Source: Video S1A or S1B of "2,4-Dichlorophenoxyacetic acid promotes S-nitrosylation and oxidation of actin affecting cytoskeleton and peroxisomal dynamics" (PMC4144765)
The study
The authors spray Arabidopsis plants with a high, herbicidal dose of the synthetic auxin 2,4-D and examine leaf shape, reactive oxygen species, nitric oxide, the actin cytoskeleton and organelles.

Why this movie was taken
It belongs to a control/treated pair used to look at peroxisomes in leaf epidermal cells. The plants express GFP-SKL, a GFP sent to peroxisomes, so green marks peroxisomes; nothing else is labelled. For the treated condition, plants were sprayed once with 23 mM 2,4-D and examined after 72 h; controls were sprayed with the solvent DMSO. Confocal time-lapse, single panel; about 21 distinct images, with movies stated to be assembled at five frames per second. The real interval between images and the scale are not given; no clock or scale bar is visible.

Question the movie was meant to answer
How do peroxisomes behave over time in leaf epidermal cells, with or without 2,4-D?

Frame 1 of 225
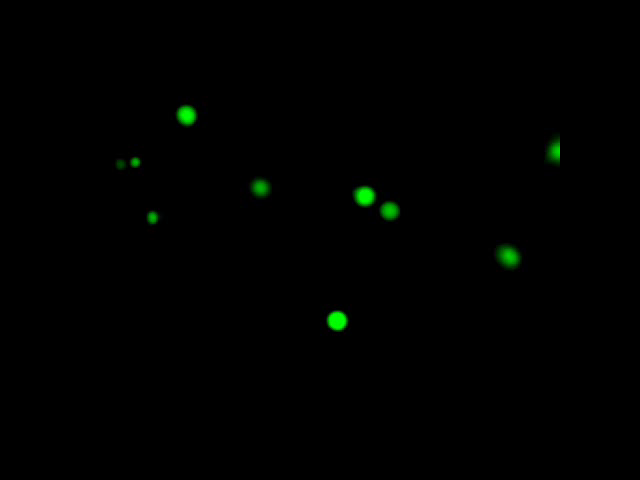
These leaf epidermal cells have packed GFP-SKL into their peroxisomes. The SKL tail is a peroxisomal targeting signal that the receptor PEX5 recognises and carries into the matrix, so each filled spot is probably one organelle that is importing protein or has done so. In plant cells generally, peroxisomes oxidise fatty acids, take part in photorespiration, and both make and destroy hydrogen peroxide. They sit in the thin cytoplasm pressed around a large vacuole, where myosin XI motors pull them along actin bundles, with stops and changes of direction. Their movement therefore reports on the actin tracks and motors, which is what the study tests under herbicidal 2,4-D.

About ten peroxisomes are visible, mostly round and separate, with no clumps or long tubular extensions. Two lie close together, which could be a chance meeting, a tether or a recent division. One is slightly oval, and three are clearly smaller. Dim, soft-edged ones may lie partly out of the focal plane, so their brightness does not measure GFP content. Cell walls, actin and vacuole are unlabelled, so I cannot assign peroxisomes to particular cells. A single frame shows neither motion nor whether this plant was treated.

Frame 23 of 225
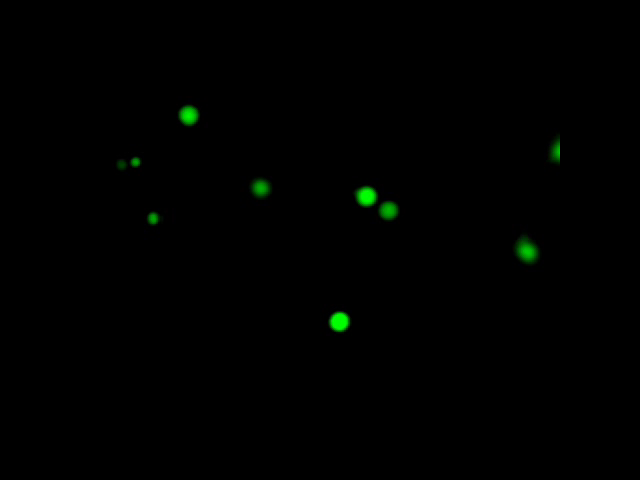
One peroxisome is travelling while the rest of the population barely moves. The slightly oval organelle advances by nearly its own diameter, in two similar steps in the same direction, with no visible stop or reversal. This is consistent with myosin XI hauling it along an actin bundle, although flow of the surrounding cytoplasm could also carry it. Most others shift by about a tenth of a diameter or less. Drift of the leaf cannot explain all of this, because the members of the close pair move slightly toward each other. The near-stationary ones are probably tethered or jiggling in still cytoplasm, and such mixed behaviour does not tell us whether 2,4-D was applied.

The traveller now has a faint bulge on one side. This may be a short membrane extension (a peroxule), which in other plant work can appear under oxidative stress, or a second peroxisome partly behind it. One image cannot separate these.

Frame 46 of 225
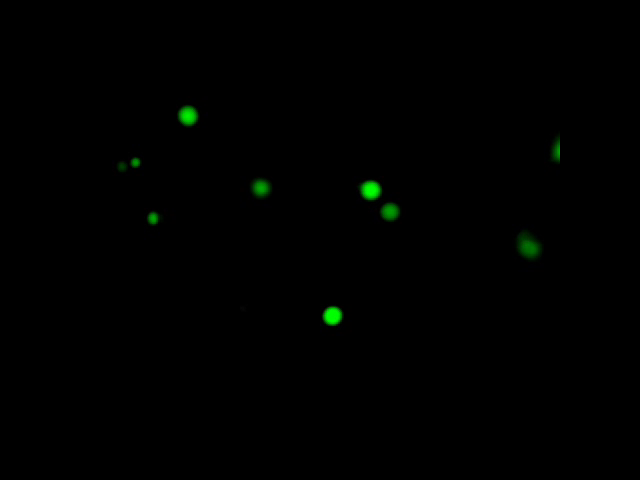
Movement has passed from one peroxisome to others. The earlier traveller makes one more short advance and then nearly stops, while two bright peroxisomes that had barely moved set off, mostly late in the interval. The isolated one shifts about half its diameter and changes heading; the bright member of the close pair shifts about a third. They head in different directions while several others stay put, so neither leaf drift nor one shared stream explains this. Intermittent myosin XI pulling on differently oriented actin bundles fits, though local cytoplasmic flow or release from a tether remains possible.

The pair's centres move slightly apart, reversing their earlier approach. Chance proximity or a loose link now seems likelier than tight tethering, and nothing shows division. The traveller dims, probably by leaving the focal plane, but its bulge persists beside it, so a peroxule or an overlapping peroxisome both remain possible. Such stop-and-go movement shows that some motility survives here, without identifying the treatment.

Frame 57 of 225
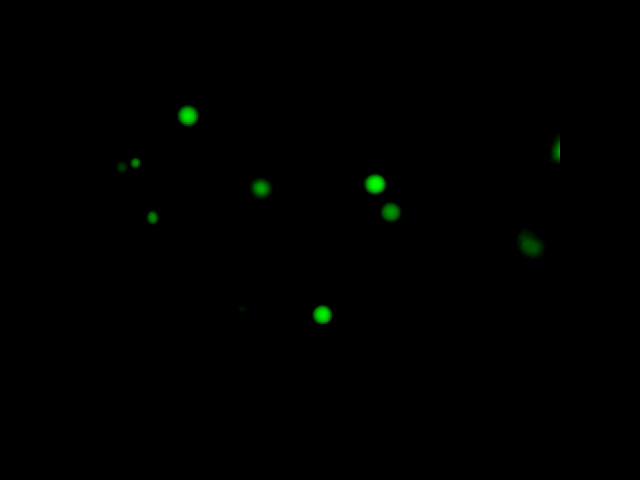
The two peroxisomes that set off earlier keep moving, so these look like sustained runs rather than single jerks. The isolated one advances about half a diameter, and the bright member of the pair just over a third on a different heading. Their neighbours shift by only a few percent of a diameter, so leaf drift is again ruled out. Separate actin bundles with myosin XI engaged on each organelle would explain this best, though local cytoplasmic flow remains possible.

The bright peroxisome is leaving its partner, which hardly follows: the gap widens and no GFP-SKL bridge is visible. This further weakens the idea of a tight tether, and nothing suggests a division in progress.

The earlier traveller creeps on and dims, its bulge now blending into the main body. It is probably slipping out of focus, so a peroxule and an overlapping second peroxisome still cannot be told apart. The treatment also remains undetermined.

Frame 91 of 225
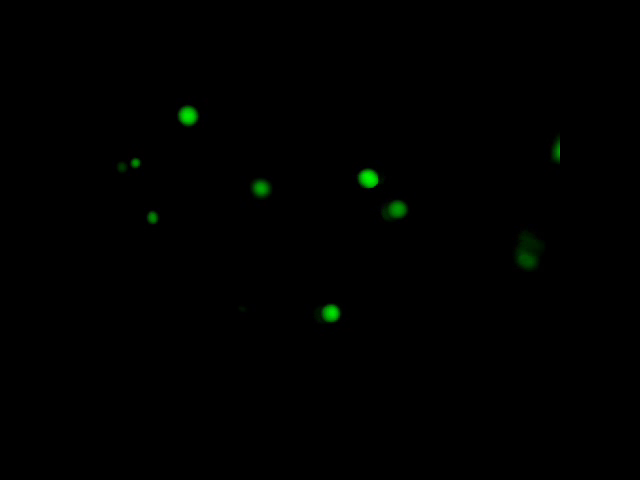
The isolated peroxisome doubles back. It had been running one way for two images, and now it returns by nearly half a diameter almost to where its last step began. Myosin XI walks one way along a filament, so a motor-driven return needs a switch to an oppositely oriented filament or bundle. A local cytoplasmic eddy, recoil of an elastic link or undirected wandering could also do it, so the earlier run cannot be assigned to one bundle.

The bright member of the pair next turns by about a right angle, and finally its dimmer partner moves about a third of a diameter on a diverging heading. Their separation widens by nearly a third, so a tight tether or ongoing division looks still less likely. The old traveller turns back too, by about half its width against its recent creep.

The other peroxisomes show no change at all in position or brightness, although all had been fading slightly until now. Those parts of the image were probably not refreshed, so their stillness is no evidence of tethering, and the faint copies left behind the movers are probably old image data. The traveller's bulge is harder to dismiss: it appeared where that organelle had not been and shifted with it, so a peroxule or an overlapping second peroxisome stays possible. The treatment remains undetermined.

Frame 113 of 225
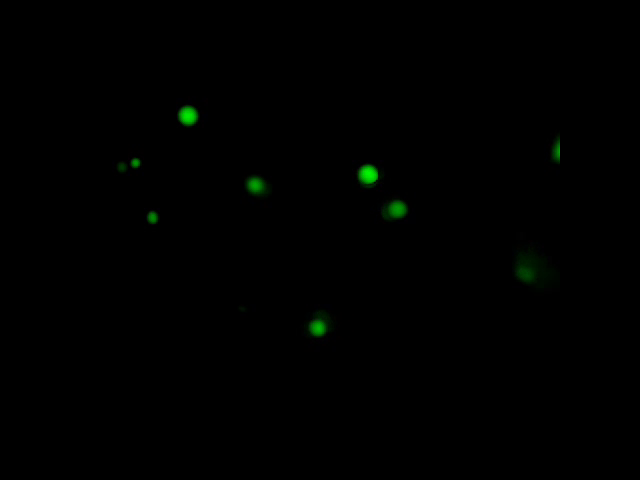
The isolated peroxisome reverses a second time and then turns. It first goes back about half a diameter, roughly undoing its last step, then moves about as far again on a clearly different heading. Returning over nearly the same ground twice fits short pulls along oppositely oriented actin filaments. Looped tracks are another possibility, since circular actin bundles turn mitochondria around in Arabidopsis root hairs (PMC3953408). Local cytoplasmic swirling or undirected wandering could also do this. Its dimming probably means that it is also moving in depth.

A previously near-stationary peroxisome now shifts about a third of its diameter, so staying put is not a permanent state. Later, the bright member of the pair edges farther from its partner, while the old traveller continues on its new heading by just over half its width and fades, probably leaving focus. The remaining organelles again look identical to the earlier image, so whether they truly rested cannot be judged. Motility is individual in those that can be followed, and still compatible with either treatment.

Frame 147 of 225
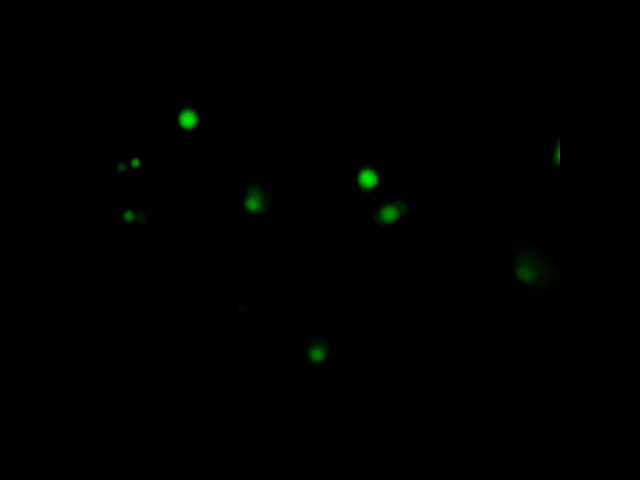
One of the three clearly small peroxisomes makes the longest run relative to its size. It covers about two of its own diameters in two steps on nearly the same heading. Myosin XI carrying it along one actin bundle fits this persistence well. An apparent pause between the steps, and the stillness of the two other small ones, may only mean that those parts of the image were not refreshed.

The dimmer partner of the old close pair goes back nearly half a diameter, almost exactly undoing its earlier excursion, and the gap narrows slightly. This is a second organelle doubling back, and it ends near its starting place. A link to something fixed could pull it home, but an opposite filament, local flow or chance would look the same.

Late in the interval, two well-separated larger peroxisomes jump by about 0.9 and 1.2 of their starting diameters along nearly parallel headings, and one dims as if leaving focus. Parallel bundles or a shared cytoplasmic stream could explain this, so a stream is more plausible than before. Several others creep slightly the same way, so a little tissue drift is possible, though it cannot account for such unequal distances. Motility clearly persists, but the treatment remains undetermined.

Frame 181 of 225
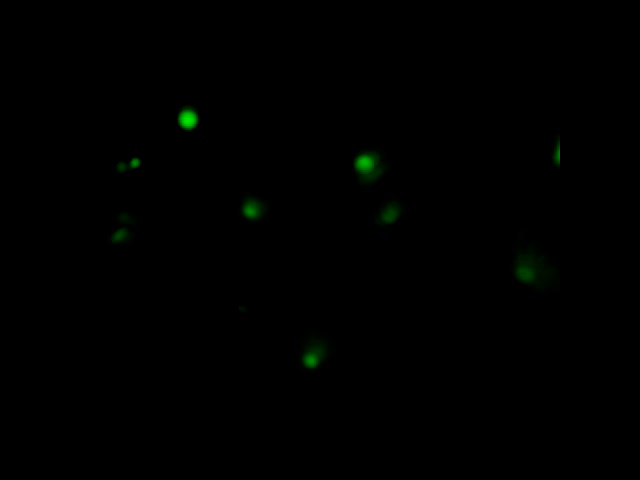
The close pair separates decisively as its bright member moves about three-quarters of a diameter away from its partner. The partner stays in place and dims sharply within one image, probably sinking out of focus. Their centre-to-centre gap grows by about two-fifths with no GFP-SKL bridge, so the slight narrowing seen last time was no sign of attachment.

In the same image another larger peroxisome moves a little under half a diameter on a widely different heading, more than a right angle away. A single stream sweeping all of them is therefore unlikely, whereas myosin XI on differently oriented actin bundles fits, as do separate local flows.

The small runner then turns sharply and covers nearly two more diameters, perhaps by switching bundles. In that same image a larger peroxisome shifts about a third of its diameter in much the same direction, so a shared local flow remains possible. The runner looks dimmer and stretched along its path, but scan blur or incomplete image updating could produce that shape. Its two small neighbours, together with the brightest peroxisome, are refreshed here and have not moved, so transport really is selective at this point. The treatment is still undetermined.

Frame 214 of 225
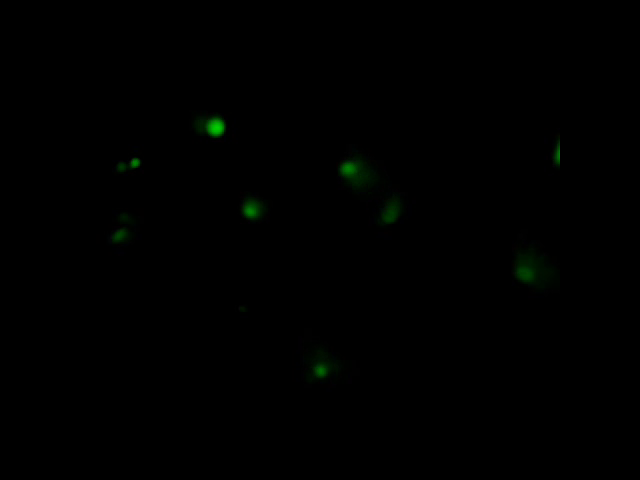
Three larger peroxisomes move by separate routes, and two of them double back. The brightest, almost still until now, covers about one and a third diameters in one step, which fits myosin XI engaging with an actin bundle or a burst of local flow. A second, apparently the one that left the close pair, moves about a diameter back toward its old partner's level, then turns back along a different line and dims, probably changing depth. The isolated one reverses its last step, travels about two-thirds of a diameter, then turns sharply for somewhat less than a diameter more.

The isolated peroxisome has now reversed repeatedly, and others have done so too, so back-and-forth movement is common among these organelles. Oppositely oriented filaments could produce it, but so could swirling cytoplasm or recoil of an elastic link. One common stream cannot explain such divergent paths.

The small runner shows no further travel. Its part of the image is almost unchanged, so neither its stop nor its persistent stretched outline can be trusted, and motion blur, real elongation or old image data all remain possible. Motility persists late in the movie, without revealing the treatment.

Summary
In leaf epidermal cells, peroxisomes import GFP-SKL and, as known from other work, myosin XI carries them along actin through the thin cytoplasm around the vacuole. Here about ten separate peroxisomes move individually, mostly by less than a diameter between images. The first traveller advances by frame 23 and slows by frame 46, as two others start (frames 46–57). The isolated one doubles back by frame 91 and again by frame 113. A small peroxisome runs about two diameters by frame 147, then turns and runs nearly as far again by frame 181. The close pair separates, its centre-to-centre gap roughly doubling by frame 214. The brightest peroxisome, almost still until then, moves about one and a third diameters between frames 181 and 214. Two small neighbours hardly move. Differently oriented actin tracks probably explain these routes, but actin is unlabelled and local cytoplasmic flow or recoil from links could contribute. Several movers dim, probably by changing depth. No fusion, division or clumping is evident. Real time is unknown.

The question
Partly answered. These peroxisomes are motile but selectively so: short runs, turns and frequent reversals, while neighbours refreshed in the same images stay put (clearest up to frame 57 and at frame 181). Divergent routes rule out leaf drift or one common stream. After frame 57 much of the picture is refreshed only where something moved, so long rests and odd shapes are unreliable and net displacements are the firmest evidence. The effect of 2,4-D is not answered. In the other single-marker movie, probably the companion of this one, peroxisomes move about half an apparent diameter per image on average, against roughly an eighth here up to frame 68. In raw image distance the difference is about two and a half fold. If 2,4-D slows peroxisomes, this would be the treated plant; but the files are unlabelled, scale and interval are unknown, and one cell region of each is too little to decide.

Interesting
First, the pair's dimmer member moves out by frame 91 but is back near its starting position by frame 147 and still there at 214, while its former neighbour leaves. It may be tethered, perhaps to ER or a chloroplast, with moderate confidence in the return and low confidence in a tether. Dual labelling and optical-tweezer pulls could test this.

Second, three peroxisomes look clearly smaller, yet one runs roughly three diameters net while two stay almost fixed. They could be young organelles, or large ones sectioned off-centre. Confidence in their different net travel is high, in a distinct class low. Z-stacks, with PEX11 or DRP3 mutants, would help.

Third, at least three larger peroxisomes reverse course, the isolated one repeatedly (by frames 91, 113 and 214), the pair's dimmer member (147) and its bright member (214). Antiparallel or looped actin, local eddies or elastic recoil could do this. Confidence in the reversals is high, in their cause low. Fast imaging with Lifeact, a cytoplasmic flow tracer, latrunculin and myosin XI mutants could separate these.

